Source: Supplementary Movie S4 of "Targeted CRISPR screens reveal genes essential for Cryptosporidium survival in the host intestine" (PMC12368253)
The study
The authors develop genetic tools for the intestinal parasite Cryptosporidium parvum, including pooled CRISPR knockout screens in mice and a rapamycin-inducible gene excision system (diCRE). One gene they follow up encodes Cp23 (immunodominant antigen 23), a vaccine candidate whose function was unknown.

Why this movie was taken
It is one of two movies of the rapamycin-treated condition; two others show the DMSO vehicle control. A monolayer of human intestinal epithelial cells (HCT8) is infected with Cp23-diCRE parasites and treated with rapamycin, which causes excision of the Cp23 gene. It was filmed at 18 h post infection, around the time parasites pass from one host cell to another as merozoites. Single grey panel, phase contrast, 40x objective, 37 °C, with no fluorescent marker. Images were acquired at 25 frames per second; the movie is a short clip from a longer recording. No clock or scale bar is visible in the frames shown, and many frames in the file are repeats, so playback speed is uncertain.

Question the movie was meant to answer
How do parasites treated to remove Cp23 behave in and around their host cells at this stage, and do individual parasites move, and if so how far?

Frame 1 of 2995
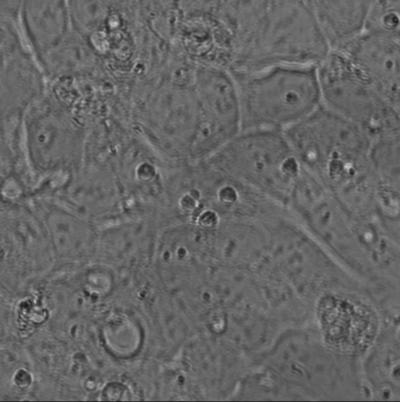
The human HCT8 epithelial cells form a continuous sheet, with ridged cell borders and pale nuclei carrying dark nucleoli, and *Cryptosporidium parvum* grows at their apical surface. In other work, each parasite sits inside a host-derived membrane but outside the host cytoplasm, fed through a basal feeder organelle. It divides into a meront of typically eight merozoites, which break out, glide using an actin-myosin motor and invade new cells.

Rapamycin joins the two halves of Cre recombinase and excises Cp23. Cp23 is known as a surface antigen that motile stages leave in trails, so its loss might plausibly affect gliding, egress or invasion. Excision need not be complete, and protein made earlier could persist; nothing here reports either.

At this moment many stages appear to be present together. The compact, refractile spheres near the centre are probably meronts, and the striped interior of one suggests merozoites already packed side by side, close to release. Smaller dark bodies could be young trophozoites or free merozoites seen end-on, though some are probably host nucleoli. The large clear vacuole and coarse granular patches suggest stressed or dying host cells, without showing that parasites caused it. Parasites evidently can develop this far under treatment; whether any move, one frame cannot tell.

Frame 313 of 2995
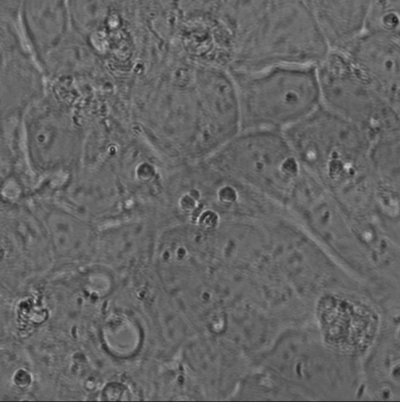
A few slender bodies, probably free merozoites, are moving without getting anywhere. The clearest lies between the two clear vacuoles: it begins faint, sharpens into a rod and swings from nearly flat to nearly upright while its centre hardly shifts. Another, over a host cell near the lower right, changes from a pale curve to a dark rod in almost the same place, and a compact body left of the meronts now looks round, perhaps tipped end-on.

Productive gliding should carry a merozoite forward along its long axis, and none clearly does so here. Pivoting could mean attachment at one end with a motor that gains no traction, or simply Brownian tumbling. Poor traction would fit loss of a surface and trail antigen, but without the DMSO control that is only a guess.

The meronts stay intact, so no egress is seen. Inside the striped one, however, the bands slowly rearrange within a steady bright outline, while the neighbouring meronts barely change, so the packed merozoites are probably already shifting. A bright granule that began over the smaller vacuole has wandered out past its edge, so it was probably lying over the vacuole rather than enclosed in it, and drifts passively.

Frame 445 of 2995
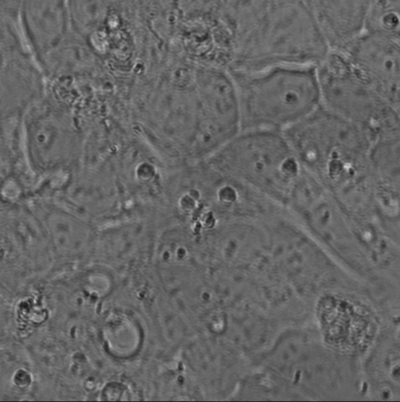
The striped meront breaks open, the first egress seen here, and it does so in three quick steps. First the bright rim around the packet dims and the packet looks tighter, as if the enclosing membrane has opened or lost its contents. Only then do the parallel bands turn from curved to steep. Finally the round outline is gone, leaving separate short dark bodies with bright gaps, some pushed out on the side facing away from the intact meronts. The whole sequence takes about a dozen distinct images. This supports the earlier reading that the stripes were mature merozoites packed side by side.

Because the bands turn after the rim dims, this larger reorientation could be merozoites moving actively or simply springing apart once confinement is lost; a change of focus at the rim cannot be fully excluded. In *C. parvum*, silencing protein kinase G blocks merozoite egress (PMC7262579), so that pathway probably acts here, though nothing in the movie reports it. Neighbouring meronts stay round, so release is timed per meront.

If Cp23 is truly gone from this one, its merozoites can still form and start to exit. They remain clustered so far, and the rods elsewhere only pivot or shift slightly, so whether the new merozoites can glide away is still open.

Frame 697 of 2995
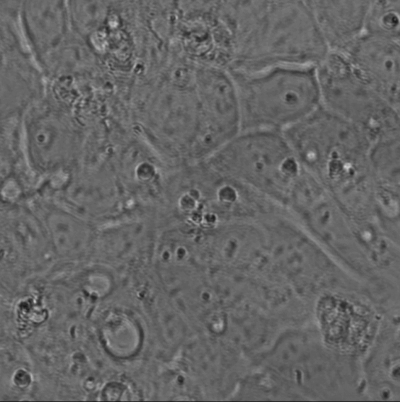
Most of the opened meront's merozoites have not dispersed. They still jostle as a tight knot of dark bodies and bright gaps beside the intact meronts, rearranging until the outline looks flatter and two compact bodies stand out. One body is an exception: it slips out early on the side away from the intact meronts, about a body length from the packet, then lies there as a faint, slender curve and goes no farther. Membrane remnants or a residual body may be tethering the rest, or they may lack effective gliding, so egress looks incomplete.

The rod between the vacuoles shifts by roughly half its length early on, then stays with its upper end near the smaller vacuole's lower rim while its lower end swings across. That favours attachment at one end over free tumbling, though whether the parasite's motor or passive jiggling drives it is unclear. The rod over the lower-right host cell also only rocks in place.

Of two small dark bodies stacked below the centre, the upper changes between round and elongated, then blurs into faint fringes at the same spot while the lower stays sharp. It has probably lifted out of the focal plane rather than glided off. Sustained gliding remains undemonstrated, and only DMSO controls could tie this to Cp23 loss.

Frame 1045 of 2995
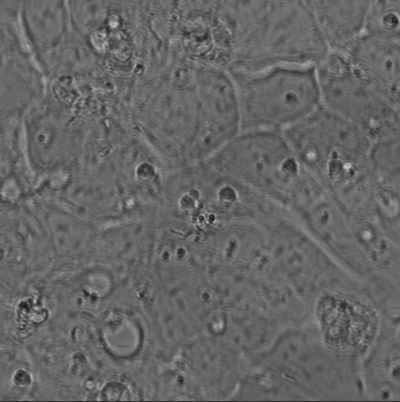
The opened meront is now shedding merozoites more clearly. Slender bodies lie on its side facing away from the intact meronts, where the first faint one already was, shift between neighbouring angles, and end as two thin rods, the farther one roughly a body length or two from the knot. Dispersal is slow and partial. Two compact, bright-rimmed bodies stay behind, perhaps merozoites seen end-on or residual material.

The departing rods make no long, directed run. Weak gliding, pushing by siblings or diffusion after a tether gives way could each produce so short a displacement.

The isolated parasites still mainly reorient. The rod between the vacuoles swings from steep to nearly flat, while the one over the lower-right host cell looks briefly round, probably end-on, then lies down about half its length away. The compact body left of the meronts becomes elongated, supporting the idea that it was a tipped merozoite. Neighbouring meronts remain closed. Separation without clear gliding fits impaired traction, but does not establish a Cp23 effect.

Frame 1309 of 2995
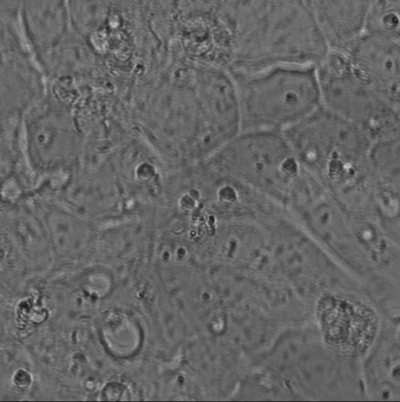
Dispersal from the opened meront has stalled. The farthest merozoite gains no ground: it curves, briefly looks round as if tipped end-on, stands upright, then lies down again as a faint arc close to where it started. Its sibling nearer the knot ends as a small bright-centred ring, probably also end-on. The knot itself loosens, and one of the two compact bodies left behind now reads as a short upright rod, so it was more likely a tipped merozoite than residual material.

Curving as well as pivoting hints at active flexing, since a stiff body that was only tumbling should keep its shape, although tilt through the focal plane can mimic a bend. Merozoites may therefore be alive but unable to turn movement into forward travel, perhaps through weak adhesion or a remaining tether.

The rod between the vacuoles tilts and returns to flat, and the lower-right one becomes steeper, both almost in place. The neighbouring meronts remain closed.

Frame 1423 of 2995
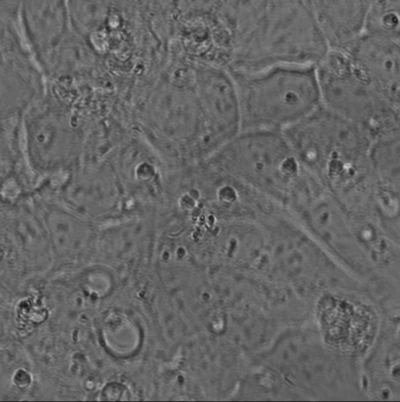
The released merozoites keep changing posture without spreading, so dispersal remains stalled. The sibling that ended as a ring holds that form at first, then becomes a short, darker body at nearly the same spot, supporting the end-on reading. Beside it, a slanting body becomes distinct below the upright rod, so the knot is loosening into individual merozoites. The farthest one stays a thin, curved rod and gains almost no distance.

Across the monolayer, the parasite between the vacuoles shrinks from a faint streak to a small round profile, probably by tipping up, while the lower-right rod flattens and fades in place. Repeated tipping at fixed positions fits parasites held at one end, with weak or unproductive motor activity, but Brownian rocking on a tether would look similar. The neighbouring meronts stay closed, and no invasion is visible.

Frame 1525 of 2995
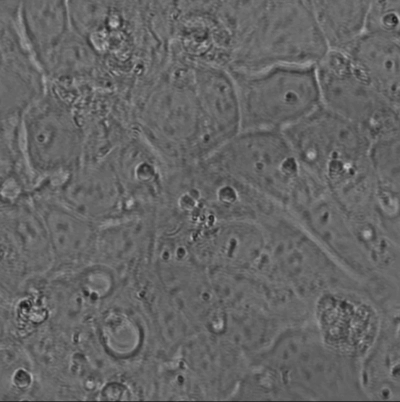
The released merozoites still turn in place without gaining ground. The sibling nearest the knot looks compact, with a small bright centre midway, then lengthens into a slanting rod at almost the same spot. The farthest one stays a thin, curved arc about as far from the knot as before.

The parasite between the vacuoles lies down again from its small round profile into a short, flat rod, supporting the idea that it had tipped up. The lower-right rod swings from slanted to nearly upright. Such reversals over a fixed point fit tethered or one-end-attached bodies, moved either by a motor that makes no headway or by thermal rocking.

Near the bottom of the field, the upper of the two stacked bodies darkens and sharpens again where it had shown only as faint fringes. It is most likely the same parasite, which rose above the monolayer and settled back rather than gliding away, so it is not a new arrival. Neighbouring meronts remain closed.

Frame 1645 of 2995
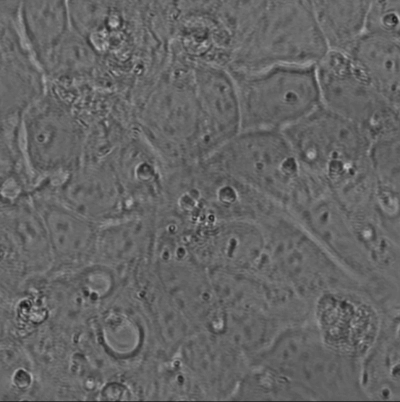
The farthest released merozoite has tipped up without travelling. Its thin arc fades, shortens to a compact body and then holds as a small bright-centred ring, near the middle of where the arc lay. Pivoting around an attached end should leave the ring at one end of the arc, so turning about its own centre, as in Brownian tumbling, now looks at least as likely for this parasite. The arc also carried parallel fringes like those of an out-of-focus rod, which weakens my earlier suggestion that its curve showed active flexing.

The other parasites also only reorient. The rod between the vacuoles steepens, then flattens and fades; the lower-right one swings from upright to flat. The upper of the two bodies near the bottom, back in focus, becomes a ring and shifts slightly sideways. The sibling beside the knot blurs, probably by leaving focus.

Neighbouring meronts remain closed. No gliding or invasion is visible, and without the controls this cannot be assigned to Cp23 loss.

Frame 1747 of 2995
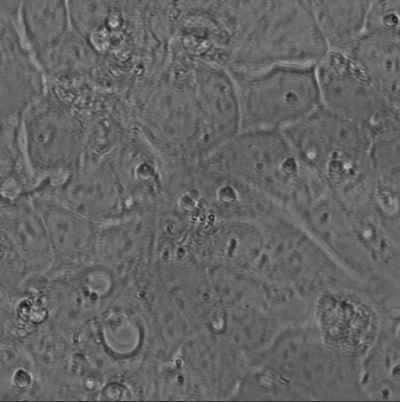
The farthest released merozoite keeps tipping up and lying down without leaving its spot. Its ring opens into a short hook, closes back to a ring, then ends as a fainter hook, and it moves less than its own length. Such back-and-forth reversals favour passive rocking. In related parasites such as *Toxoplasma*, motor-driven twirling and circling usually keep a consistent handedness. Yet this merozoite has stayed close to one place since release, so a loose tether or weak adhesion to the host surface is probably holding it.

Its sibling beside the knot briefly sharpens, then blurs into curved fringes almost in place, supporting the view that it had only left focus. The lower-right rod becomes more distinct and slanted, and another upright rod at the nearby host cell border also tilts. The compact bodies left in the knot barely change, and neighbouring meronts stay closed. Parasites therefore reorient repeatedly, but none makes a directed run or visibly enters a cell.

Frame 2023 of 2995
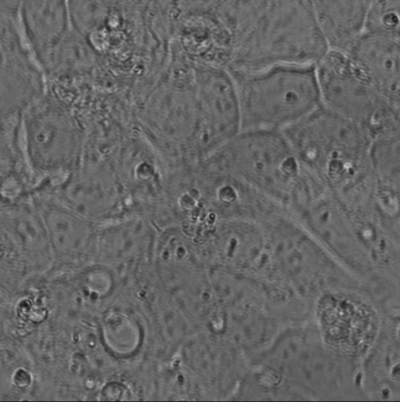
The farthest released merozoite has moved outward by about one body length, its clearest displacement since dispersal stalled. Its hook tips end-on, then straightens into a thin rod that shifts farther from the knot and slows, finishing near a host cell border. This weakens the earlier idea that a tether was holding it. The track runs obliquely to the body rather than clearly along its long axis, so a brief motor-driven push is possible, but drifting, with most of the shift early and tumbling on top, explains it equally well.

Its sibling moves less, becoming a bright-centred ring, holding that form, then fading into an arc just above two dark bodies. Within the knot, one compact body lengthens upright and several curved, slender ones sharpen along the lower edge, so many merozoites probably remain there. The lower-right rod blurs, while the one at the nearby border shifts by less than its length. Neighbouring meronts stay closed. Sustained gliding and invasion are still not seen.

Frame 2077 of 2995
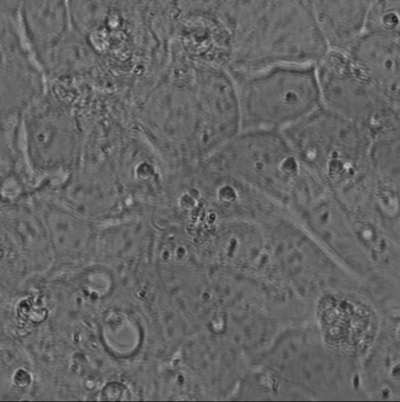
The farthest released merozoite has stopped advancing, so its outward move did not become a glide. It turns from a slanting rod into a broad, shallow arc beside the same host cell border, and its centre, if anything, slips slightly back toward the knot. Sustained gliding should have carried it on along its axis. A halt and reversal fit drift with tumbling better, although brief adhesion at the border could also hold it.

Its sibling shortens from an arc to a compact body and then a small bright spot above the two dark bodies, probably tipping end-on and leaving focus. The bright-centred body beside the larger vacuole does the opposite, opening into a faint slanting streak almost in place. The lower-right rod sharpens again and stands nearly upright, confirming that it had only blurred, and the one at the nearby border tilts.

The knot still holds merozoites, with its lower edge less sharply resolved. Neighbouring meronts stay closed, and no invasion is visible.

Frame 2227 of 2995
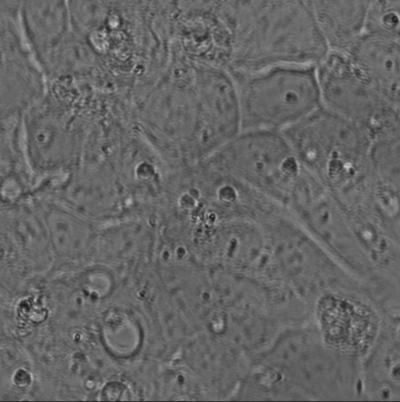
The farthest released merozoite tips up again, this time over one end of where it lay. It holds its arc at first, then shortens into a hook and ends as a small ring near the arc's outer end, away from the knot. An attached end could produce that geometry, so loose adhesion regains some support over tumbling about the centre. A slight outward drift, still less than a body length, would look much the same.

Its sibling lengthens into a broad arc, compacts, then fades into a faint curve shifted toward it by about three quarters of a body length. The slender rod below the granular patch near the upper left drifts sideways by about half its length. Gliding should follow the long axis, so passive displacement explains this better. Below it, a pale body sharpens in place into a dark one, probably by entering focus. Beside the larger vacuole, the bright-centred body stays a faint streak, while a separate dark rod next to it tips up into a ring.

The knot only rearranges and the neighbouring meronts stay closed. No directed run or invasion is visible.

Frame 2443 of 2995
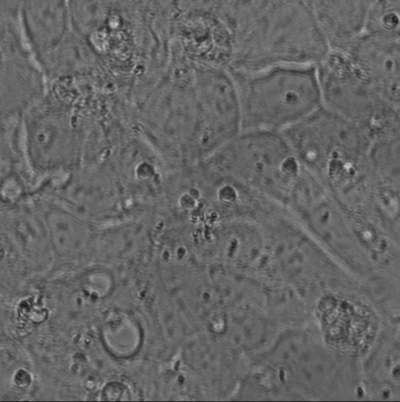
The two released merozoites have drifted into contact, so the movement here is sideways convergence rather than escape. The sibling's arc shifts toward the farthest merozoite early on, and the two slender bodies then cross into a Y or V beside the host cell border. By the end one is a compact slanting rod above a curved, fainter body. Because they overlapped, I can no longer say which is which. Both stay within about a body length of where they met, which fits drift or weak adhesion to the same patch of host surface better than gliding.

Within the knot, the lower edge reorganises into short, dark, nearly parallel bodies with a gap above them, supporting the view that several merozoites remain there, still held together.

Elsewhere, the parasite below the granular patch becomes a distinct slanting rod and the lower-right one stands upright. Beside the larger vacuole, the bright-centred body sharpens again and drifts by about half a body length toward the dark rod next to it, so the two now lie almost side by side; this too is slow and shows no run along the body axis. The neighbouring meronts stay closed, and no invasion is seen.

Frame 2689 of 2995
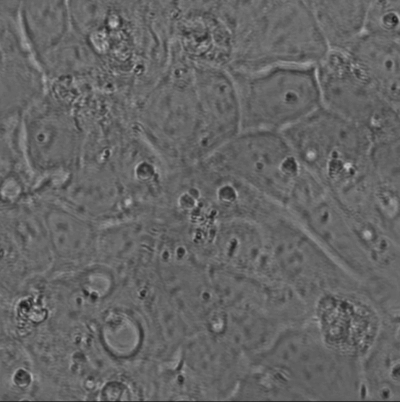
The two released merozoites part again without gliding, and both seem to have left the plane of the host surface. Their crossed Y resolves into two separate arcs, which turn from oblique to steep and then lie nearly flat, with centres about one and a half body lengths apart. They now appear as parallel, blurred fringes while the two dark bodies beside them stay sharp, so they probably float slightly above the monolayer. Gliding needs contact with a surface, so this favours drift and tumbling and weakens my suggestion that adhesion to a shared patch held them together.

The lower-right rod likewise blurs into slanting fringes in place, and the one at the nearby border lengthens and shifts by less than its length. Within the knot, the lower parallel bodies shorten, separate and regroup, one ending ring-like, probably end-on, so those merozoites still jostle without dispersing.

Neighbouring meronts stay closed, and no invasion is visible. Poor attachment could fit Cp23 loss, but equally parasites that simply never settled.

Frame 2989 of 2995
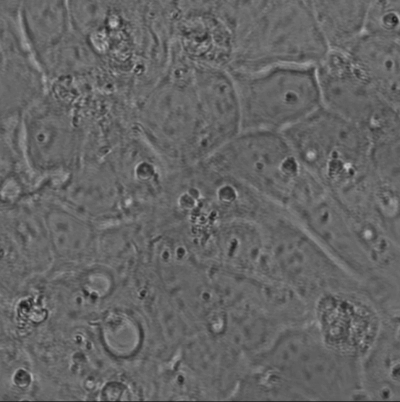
The two released merozoites first drift farther apart, when the farther one slips away from its sibling by less than its own length. The nearer then shifts back a little and sharpens into a dark slanting rod above the two dark bodies, so it has probably sunk back toward the monolayer and the gap ends much as it began. The farther stays faint, swinging from flat to steep. Sinking or rising while turning fits loose, unattached bodies better than gliding.

Inside the knot, the lower pair passes through a bright-centred, end-on profile, then breaks into smaller, blurred bodies that remain clustered. A body at the larger vacuole's edge swings from steep to flat. The border rod turns flat and fades, probably by leaving focus, while the upper body near the bottom stays in place as a slanting rod.

So under rapamycin a meront opened and shed a few merozoites, but I saw no sustained glide or invasion, and the neighbouring meronts stayed closed. This clip alone cannot say whether that reflects losing Cp23 or parasites that settled poorly; it has to be set beside the DMSO movies.

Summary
*Cryptosporidium* passes between epithelial cells as merozoites. These form in a meront at the host's apical surface, break out, and normally glide to a new cell. Frame numbers give order, not seconds: the file holds only about 350 distinct images, so 25 per second without gaps would mean about 14 s, not the 120 s implied by 2,995 frames.

At the start several refractile meronts are closed, and one shows stripes of packed merozoites that slowly rearrange. Its bright rim dims at frames 361–371, the bands turn steep by 406, and the outline breaks by 446, marking egress. One body slips about a body length out soon afterwards; two slender ones lie clear by 1045, the farthest one or two body lengths from the knot. They then mostly tip and turn in place. The farthest moves out about one more body length by 2023, but stops by 2077. The two drift together by 2443, appear to float above the monolayer by 2689, and separate again. At 2989 many siblings remain clustered, neighbouring meronts are closed, and no invasion has been seen.

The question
Under rapamycin, parasites still form a mature meront and leave it, so these steps did not fail in this meront. Individual merozoites do move, but mainly by turning, tipping and leaving focus. Over ten distinct images the two released ones typically shift about a third of a body length; the farthest ends about five body lengths from the meront's centre. Older free rods also wander, some by one and a half to two body lengths in all. Their mean squared displacement grows roughly in proportion to time, as in a random walk.

The DMSO movies look different. Merozoites there leave the opened meront in runs of about three to four body lengths within some 13–19 distinct images, with squared displacement growing as the square of time, as in directed gliding. Two in one movie follow nearly the same curved path. Few stay at the meront, whereas in both rapamycin movies a jostling cluster persists. Poor gliding and dispersal after Cp23 excision is therefore the likeliest reading. It rests on two clips per condition, without a scale bar, known image interval or proof of excision in these parasites.

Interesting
1. Most merozoites stay clustered after their meront opens (frames 446–2989). A residual body, membrane remnants or weak motility could hold them; the DMSO movies favour weak motility. I am confident of the clustering, less so of the cause. A membrane dye, a residual-body marker and longer imaging of control and treated meronts would test this.

2. Neighbouring meronts stay closed although one opens beside them. Egress may depend on each meront's own maturity rather than a shared released signal, and slow shifting of the bands while the rim was still bright suggests internal activity before opening. Confidence is moderate, since only one egress was seen here and the neighbours may be immature. Calcium reporters, nuclear counts and protein kinase G inhibitors could separate these.

3. The host sheet around the opened meront keeps its borders and the adjacent nucleus, with no visible collapse. Parasites living outside the host cytoplasm may exit without immediately lysing the cell. Confidence is moderate over this short clip; a membrane-impermeant dye such as propidium iodide, followed for hours, would show whether the cell survives.

